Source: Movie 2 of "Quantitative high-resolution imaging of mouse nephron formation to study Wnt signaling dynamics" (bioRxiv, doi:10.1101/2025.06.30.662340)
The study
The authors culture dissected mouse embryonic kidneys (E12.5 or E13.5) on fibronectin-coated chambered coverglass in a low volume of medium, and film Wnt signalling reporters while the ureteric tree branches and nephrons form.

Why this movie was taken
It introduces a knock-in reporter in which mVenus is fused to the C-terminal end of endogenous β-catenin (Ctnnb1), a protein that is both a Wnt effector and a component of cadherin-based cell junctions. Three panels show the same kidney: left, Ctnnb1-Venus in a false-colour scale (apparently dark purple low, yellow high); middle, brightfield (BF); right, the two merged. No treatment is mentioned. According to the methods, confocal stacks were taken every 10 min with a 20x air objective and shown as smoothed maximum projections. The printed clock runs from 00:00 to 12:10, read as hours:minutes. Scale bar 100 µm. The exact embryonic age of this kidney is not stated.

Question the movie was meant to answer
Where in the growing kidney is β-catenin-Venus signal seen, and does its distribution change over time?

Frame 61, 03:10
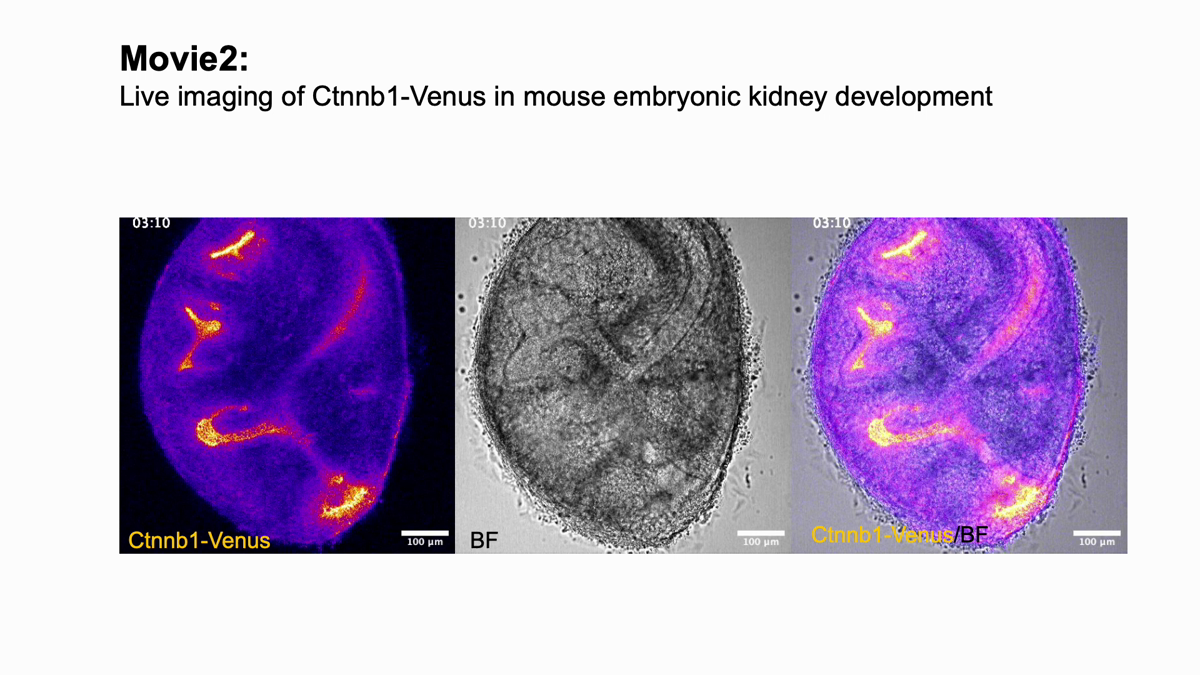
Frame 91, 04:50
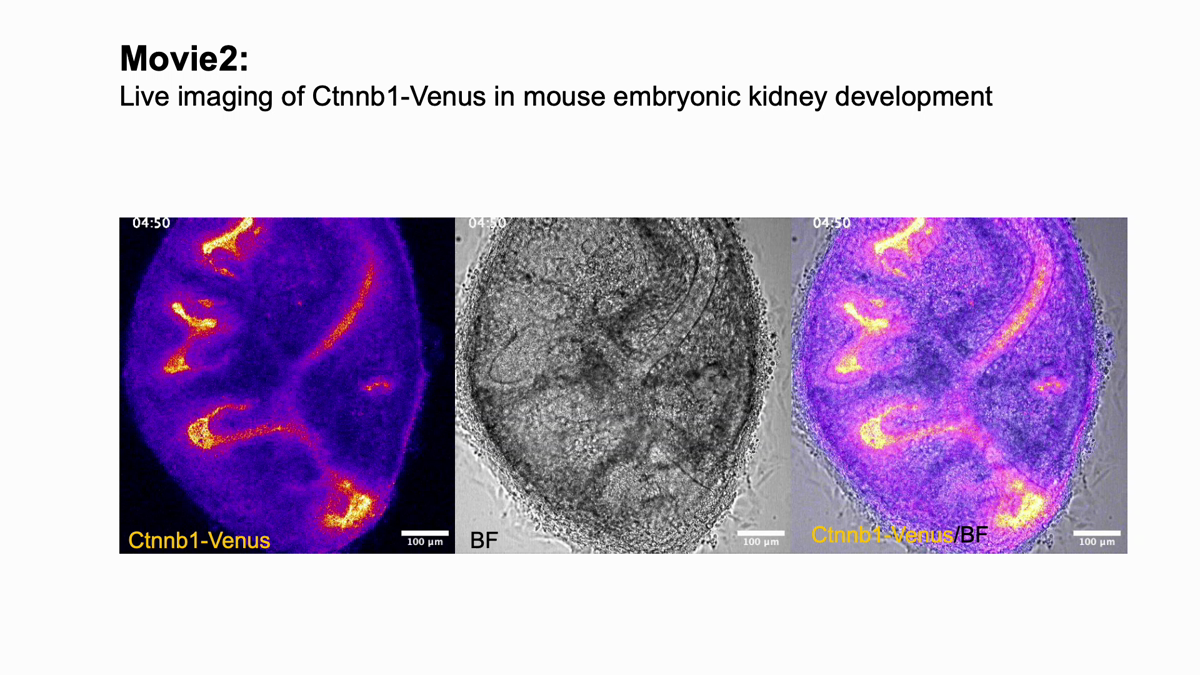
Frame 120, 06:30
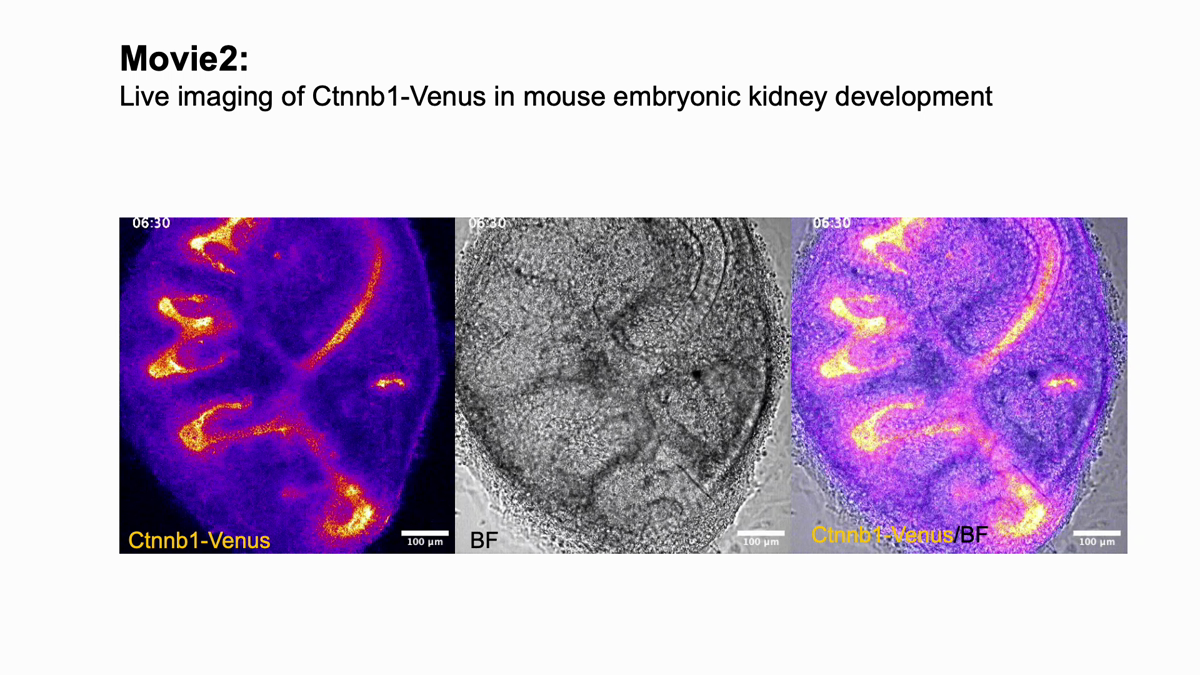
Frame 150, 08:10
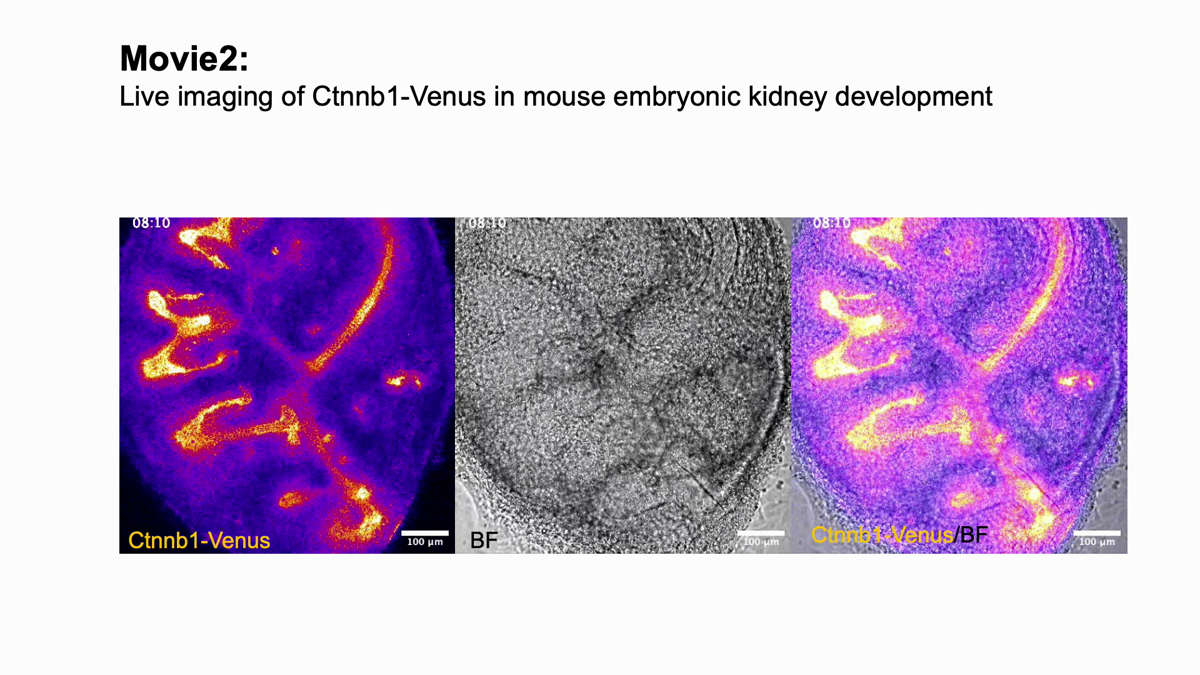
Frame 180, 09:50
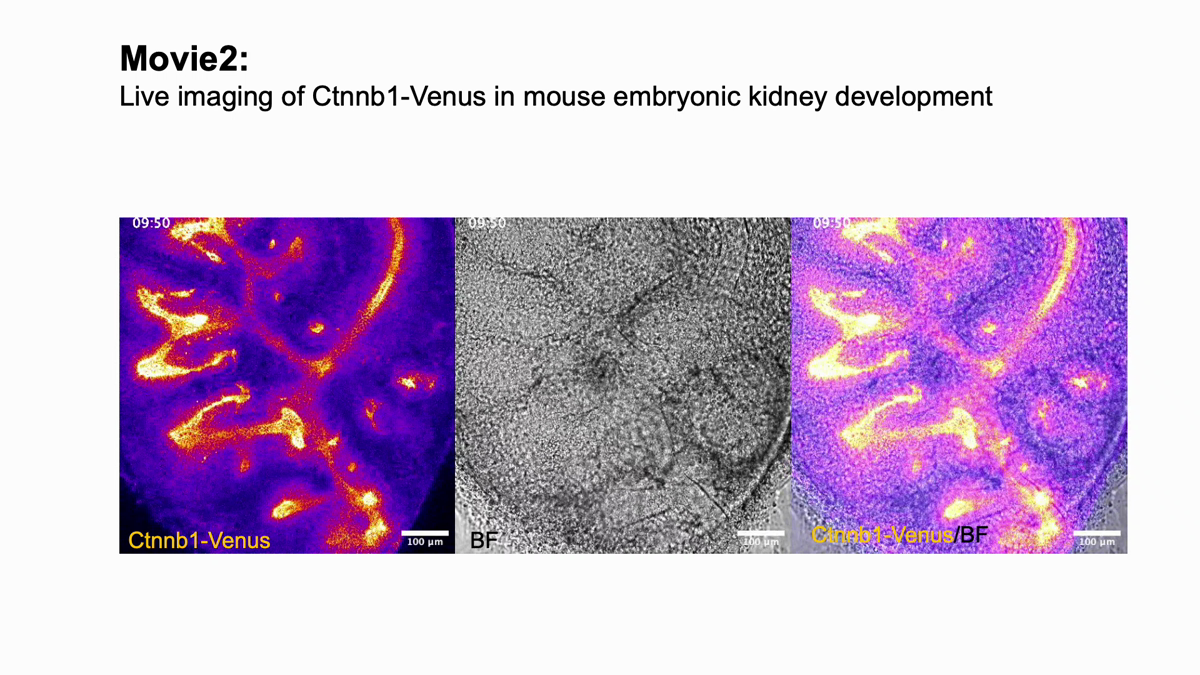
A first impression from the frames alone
A junctional β-catenin line seems to advance along one nephron from its ureteric-tip end to its far end. Seen: the far half is at mesenchymal level at 03:10. A faint line then appears, brightest beside the tip at 04:10-04:50. It reaches the far end by about 06:30 and is strong throughout by 09:50. The companion film, as recorded in the notes, shows Lef1 across this body before the line. Known: renal vesicles polarise around a lumen and their distal, tip-facing side has the highest Wnt signalling. Inference: junction or lumen assembly may start at the tip-facing end and propagate, rather than appearing all at once, with Wnt output preceding it. A nephron that tilts gradually into the imaged depth could give the same sequence.

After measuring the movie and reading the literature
Β-catenin line along a forming nephron: already reported
In one young kidney tubule the faint β-catenin signal does first appear next to the collecting-duct tip and then along the tubule, as the source paper already says of this very movie, but the order changes with the brightness level, and none of the four tubules checked showed a clean tip-to-far-end sweep throughout.

What cannot be tested comes first: there are no raw z-stacks and no membrane control, so depth, junction identity and lumen remain inference. The test of a general rule also came out against it: none of four nephrons shows a tip-to-far sweep at every brightness level.

A forming nephron must turn loose mesenchyme into a polarised tube, and β-catenin at junctions is one sign of that. The first reader saw a β-catenin line seemingly advance along one nephron from the ureteric tip. For the faint line this is right. It crosses a low threshold at 2.2, 3.2, 4.0, 4.8, 5.2 and 5.0 hours from tip end to far end, above the noise, and the order survives 30 of 30 shifted traces. Glare explains part of the first bin only. For the bright line the order dissolves: at the highest level the far end is later than the second bin in only 12 of 30 traces, and the fifth bin leads the fourth in all 30.

Did the nephron tilt into view? Lef1 in the same kidney lies about two-and-a-half to six times above mesenchyme along the axis at 00:10 to 03:00, while far Venus is at noise. Venus then rises relative to Lef1 about two-fold between 4.5 and 6 hours. Against this, Lef1 in the far half rises too, so depth is weakened, not excluded.

Other nephrons disagree. In movie 2, the lower one has no tip-first order when faint but is tip-first at the highest level, in 30 of 30 traces, which speaks for a front. The upper one runs the other way, though glare makes it weak evidence. In movie 4, the one independent film, faint Venus starts in the tip-facing half, as the paper says, but the sharp line then grows in the medial part and a proximal hook while the tip side lags. Movies 1 and 3 show the same kidney.

The best reading is junction maturation whose order varies with nephron and level. A true front remains possible.

The source paper already states the finding for this movie, including Lef1 first, and discusses what it means for early junctions. All six figures were viewed; the plots show Lef1 only. A distal-to-proximal Wnt reporter sequence was filmed in 2015. What is left is a small caution, from four hand-traced nephrons, about how far the published 'spreading' applies.

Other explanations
(1) A true tip-to-far assembly front, close to the authors' wording: for, A at 25-40 and B at 80 (30/30 traces each); against, B at 25-60, E, the high-level order in A and the sharp line in movie 4. About 20%.
(2) Tilting or flattening into the imaged depth (stack 64 µm, 9 planes). For: Lef1 in the far bins also rises, bin 5 from 66 at 03:00 to 105 at 04:00, and overall about 3-fold by 8 h, as it would if that part came into focus. Against: Lef1 is already above mesenchyme along the axis when Venus there is at noise, and from 4.5 to 6 h Venus/Lef1 in bins 4-6 rises from 0.29, 0.18, 0.25 to 0.51, 0.43, 0.61, so Venus rises beyond any change common to both colours. Different depth loss of green and red light is not excluded. About 15%.
(3) Glare from the bright ureteric arm: part of bin 1 only. About 5% as the whole explanation.

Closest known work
Nearest: the source preprint 10.1101/2025.06.30.662340 (opened): same movie, same distal-to-proximal statement, same Lef1-first order. Left as new: only the measured dependence of the order on brightness level and nephron, in 3 nephrons plus movie 4.
PMC4337611, Lindström 2015 (opened, passages): TCF/Lef::H2B-GFP time-lapse propagates distal to proximal; same direction, but a transcriptional reporter, not a junctional protein.
PMC11463967, 2024 (opened, passages): cadherins in induced nephron progenitors, Cdh3 in the distal late renal vesicle; no live order in the passages read.
PMC6828815 (opened, passages): β-catenin throughout the S-shaped body; no live order in the passages read.
PMC5358112, FiZD (opened, passages): time-lapse from renal vesicle to S-shape; junction order not addressed in the passage returned.
Yang 2013 (afadin) and Cho 1998 are cited by the source; not found by my searches, not opened.

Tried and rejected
Inferno colour inversion (residual 56). Lef1 profile with a wrong offset, redone with zero residual shift. Movie 3 as a replicate: same kidney. Movie 4 values at 08:00 drop in every bin; not used. My first statement that nephron B fills at once is narrowed: it holds for the faint line, not at contrast 80. My first saturation figure included white border; replaced by bin averages. The reader's membrane-normalised kymograph from raw stacks cannot be run.

